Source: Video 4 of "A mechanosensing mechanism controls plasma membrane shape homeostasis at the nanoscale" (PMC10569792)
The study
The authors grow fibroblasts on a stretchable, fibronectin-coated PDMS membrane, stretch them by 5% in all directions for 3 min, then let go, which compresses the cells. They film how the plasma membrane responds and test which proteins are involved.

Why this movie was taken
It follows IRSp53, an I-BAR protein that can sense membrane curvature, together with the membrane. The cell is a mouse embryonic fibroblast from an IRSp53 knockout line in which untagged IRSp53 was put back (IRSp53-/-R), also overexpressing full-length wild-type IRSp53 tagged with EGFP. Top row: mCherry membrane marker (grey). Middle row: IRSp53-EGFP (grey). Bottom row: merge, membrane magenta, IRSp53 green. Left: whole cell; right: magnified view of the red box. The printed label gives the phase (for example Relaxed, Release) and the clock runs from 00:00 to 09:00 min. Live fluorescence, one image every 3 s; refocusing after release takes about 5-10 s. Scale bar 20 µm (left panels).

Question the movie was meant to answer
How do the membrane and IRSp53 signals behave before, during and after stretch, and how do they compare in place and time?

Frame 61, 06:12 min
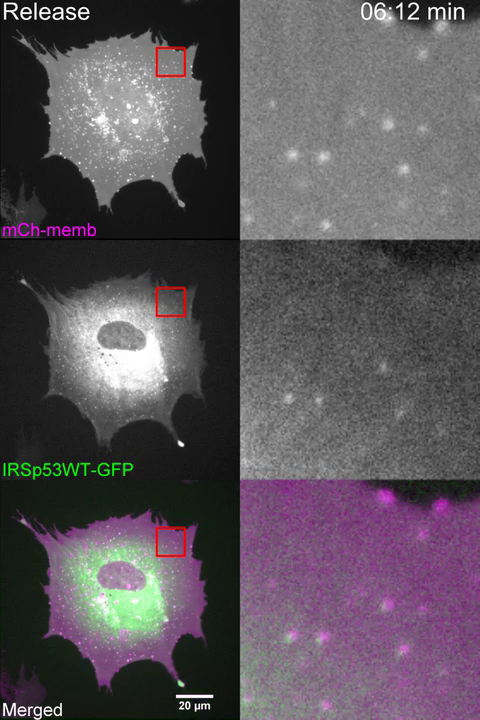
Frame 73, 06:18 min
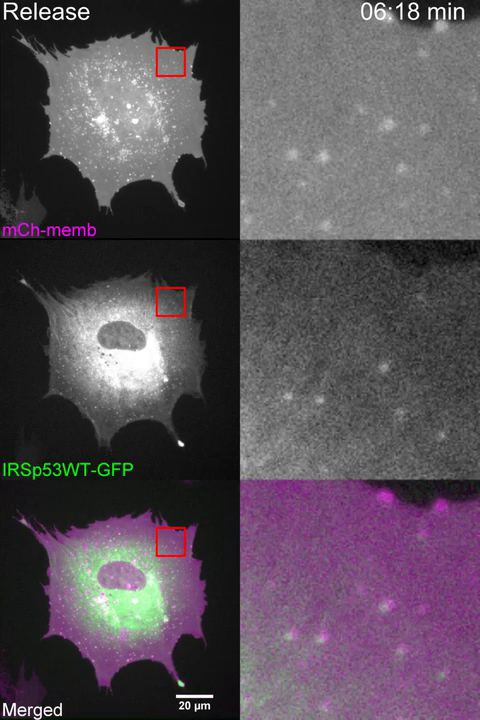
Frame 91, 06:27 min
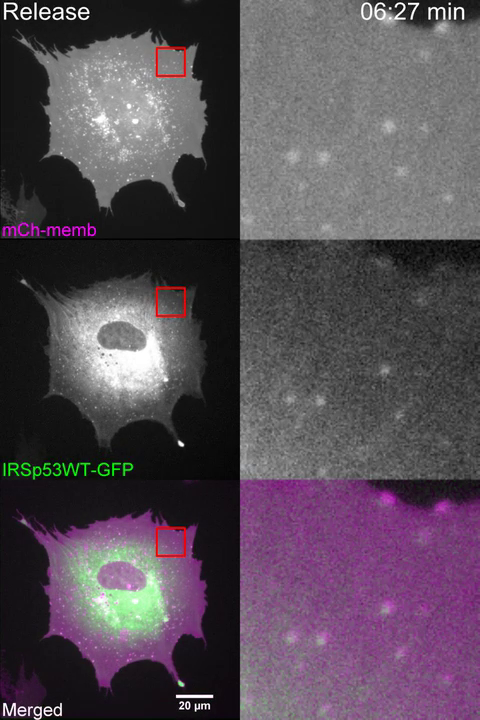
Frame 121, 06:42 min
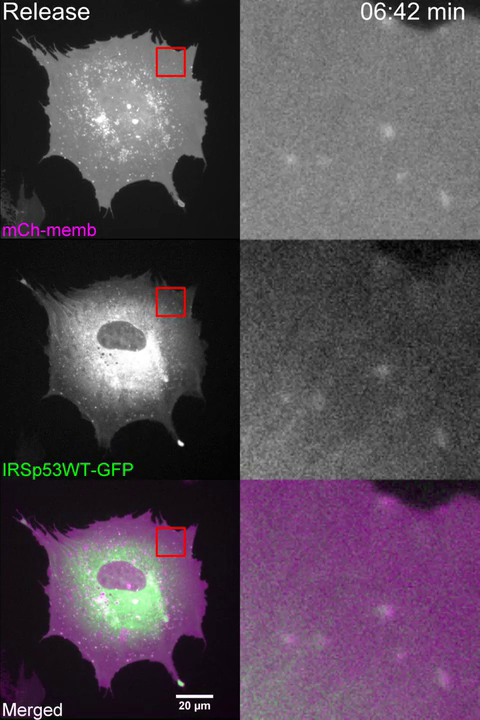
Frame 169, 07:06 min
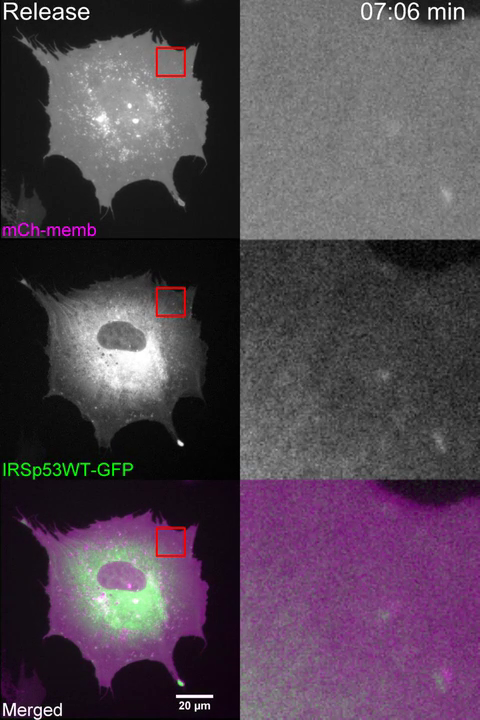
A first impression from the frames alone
IRSp53 and membrane are rebuilt at one site nearly two minutes after release, with IRSp53 slightly ahead. Frames: IRSp53 at this site becomes a short rod by about 06:48-07:12, then shrinks to a point while the membrane signal falls to near noise. At about 07:51-07:57 IRSp53 brightens again, and the membrane spot peaks a few seconds later, around 08:00-08:03. Both disperse by about 08:15. No new mechanical input occurs, and no other former fold in the region revives. Inference: a two-phase history is not passive relaxation of surplus membrane. It suggests an active local cycle, for example residual IRSp53 seeding renewed curvature or an actin pulse, as in an aborted protrusion or ruffle. Unequal channel contrast could create the order, and this is one site in one cell.

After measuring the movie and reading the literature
One membrane spot dims, brightens, becomes a streak
In one stretched and released cell, 1 of 17 bright membrane spots dimmed and then brightened again about two minutes later, but IRSp53 never left it, and its rod and streak shapes suggest a moving cell-surface protrusion and not a fold that was lost and rebuilt; no actin was imaged to test this.

Two limits come first. This is one site, 1 of 17 membrane spots in one cell, and the tests that would settle its nature, actin and depth imaging, cannot be done on this movie.

Releasing a stretched fibroblast leaves surplus membrane that buckles into small buds, which then fade. One late-forming spot behaved differently. Its membrane signal halved from 19.1 to 9.0 at 7:24-7:48, recovered to 16.6 at 7:57-8:03, and faded. The score of 10.3 exceeds every one of 150 null positions, whose maximum was 5.2. Edge sharpness and regional brightness were steady.

"Rebuilt" is too strong. IRSp53 remained clearly visible through the membrane dip: its peak brightness held, although its total fell as the rod shrank to a point. IRSp53 may lead the recovery by 6 s, with a 95% interval of 0 to 12 s, but another measure peaks at zero lag.

Shape is the best clue. At 6:30-7:15 the IRSp53 spot is a rod, aspect 1.9-2.5; in 24 spot-times from about 8 other buds the maximum is 1.63. At 8:18 both channels form a streak beyond what simulated round spots give; later fits are limited by noise. The long axis has changed angle. I infer a small surface protrusion that shortened, lengthened and moved, about 60% likely.

Several results count against this reading. Tilt alone would preserve total membrane signal, yet it fell by more than half, so length change or loss of focus depth is needed. The channel offset was unusual from 6:57, before the streak, which leaves room for a neighbouring vesicle. Two structures passing through one place is also possible.

Repetition is poor. None of four other two-channel movies shows a clear two-channel match. Membrane-only revivals occur at 3 of 42 sites in Video 2 and 2 of 8 in Video 9, one with weak protein signal, and none in Videos 5, 7 or 14. Rods and spots carrying both signals do occur before any stretch.

The source paper shows averaged single decays and stills at 0, 45 and 180 s. Its model permits tube lengthening if filaments bundle, and its individual lags include negative values. The nearest opened paper describes IRSp53 filopodia that extend and retract over about 140 s; another describes a second extension in a new direction, with myosin X. What remains new is a single candidate after stretch release. Curvature re-nucleated by retained IRSp53 is not excluded, but I give it about 5%.

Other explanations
1. A stretch-induced evagination with a genuine second round of curvature from retained IRSp53 (about 10%). For: IRSp53 retained, possible 0-12 s lead. Against: zero lead not excluded, 1 of 17 sites, shape unlike other evaginations.

2. Two structures at one place, the first fading and another moving through (about 15%). For: membrane centre drifts from x=205 to 217 and a second streak is adjacent. Against: the IRSp53 spot is continuous at x=197-200 from 6:48 to 8:00.

3. A membrane vesicle near a stable IRSp53 spot (about 10%). For: unusual channel offset from 6:57 on; moving spots are common in Video 2. Against: both channels form a streak at 8:18.

4. Noise, focus or display scaling (about 5%). Against: score 10.3 against null maximum 5.2; edge sharpness constant.

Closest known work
Nearest: PMC6385187 (opened). IRSp53 makes filopodia that extend and retract, lifetime 142 +/- 101 s in N1E-115 cells. Same: IRSp53 overexpression, lifetime near 2 min here. Differs: neuroblastoma cells, no stretch, actin imaged. Left as new: only the sighting of one such candidate after stretch release.

PMC5651867 (opened): one filopodium retracts, then extends again in a new direction. Same: two phases and a change of direction. Differs: myosin X, leading edge, longer (about 2.4 micrometre phases).

PMC10569792 (source, opened): same assay; single decay; its model allows a bud to lengthen into a tube with bundled filaments.

PMC2682576 and PMC4634128 (abstracts only): background on IRSp53 I-BAR filopodia and curvature sensing.

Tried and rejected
Aperture centred on IRSp53 for both channels: missed the offset membrane signal. Focus and rescaling: rejected. IRSp53-first order: zero not excluded. Revival at other sites in this panel: 0 of 16. The Video 5 site I first thought fluctuated with weak protein signal scores 3.2 against null p99 7.9, so it is late-forming, not a revival. A looser late-spot test passed in Videos 2, 5, 7 and 9; it mixed late formation with revival and is replaced by a check. First binning of the 287-frame movies was wrong and was redone. Reference fits in a check were partly misplaced and one showed an IRSp53 aspect of 2.4; correctly located fits gave at most 1.63. The whole-cell panel was judged too coarse and was not searched. On-screen labels of two opened files differ from their captions (4KE-IBAR against I268N; delta-IBAR against I408P).

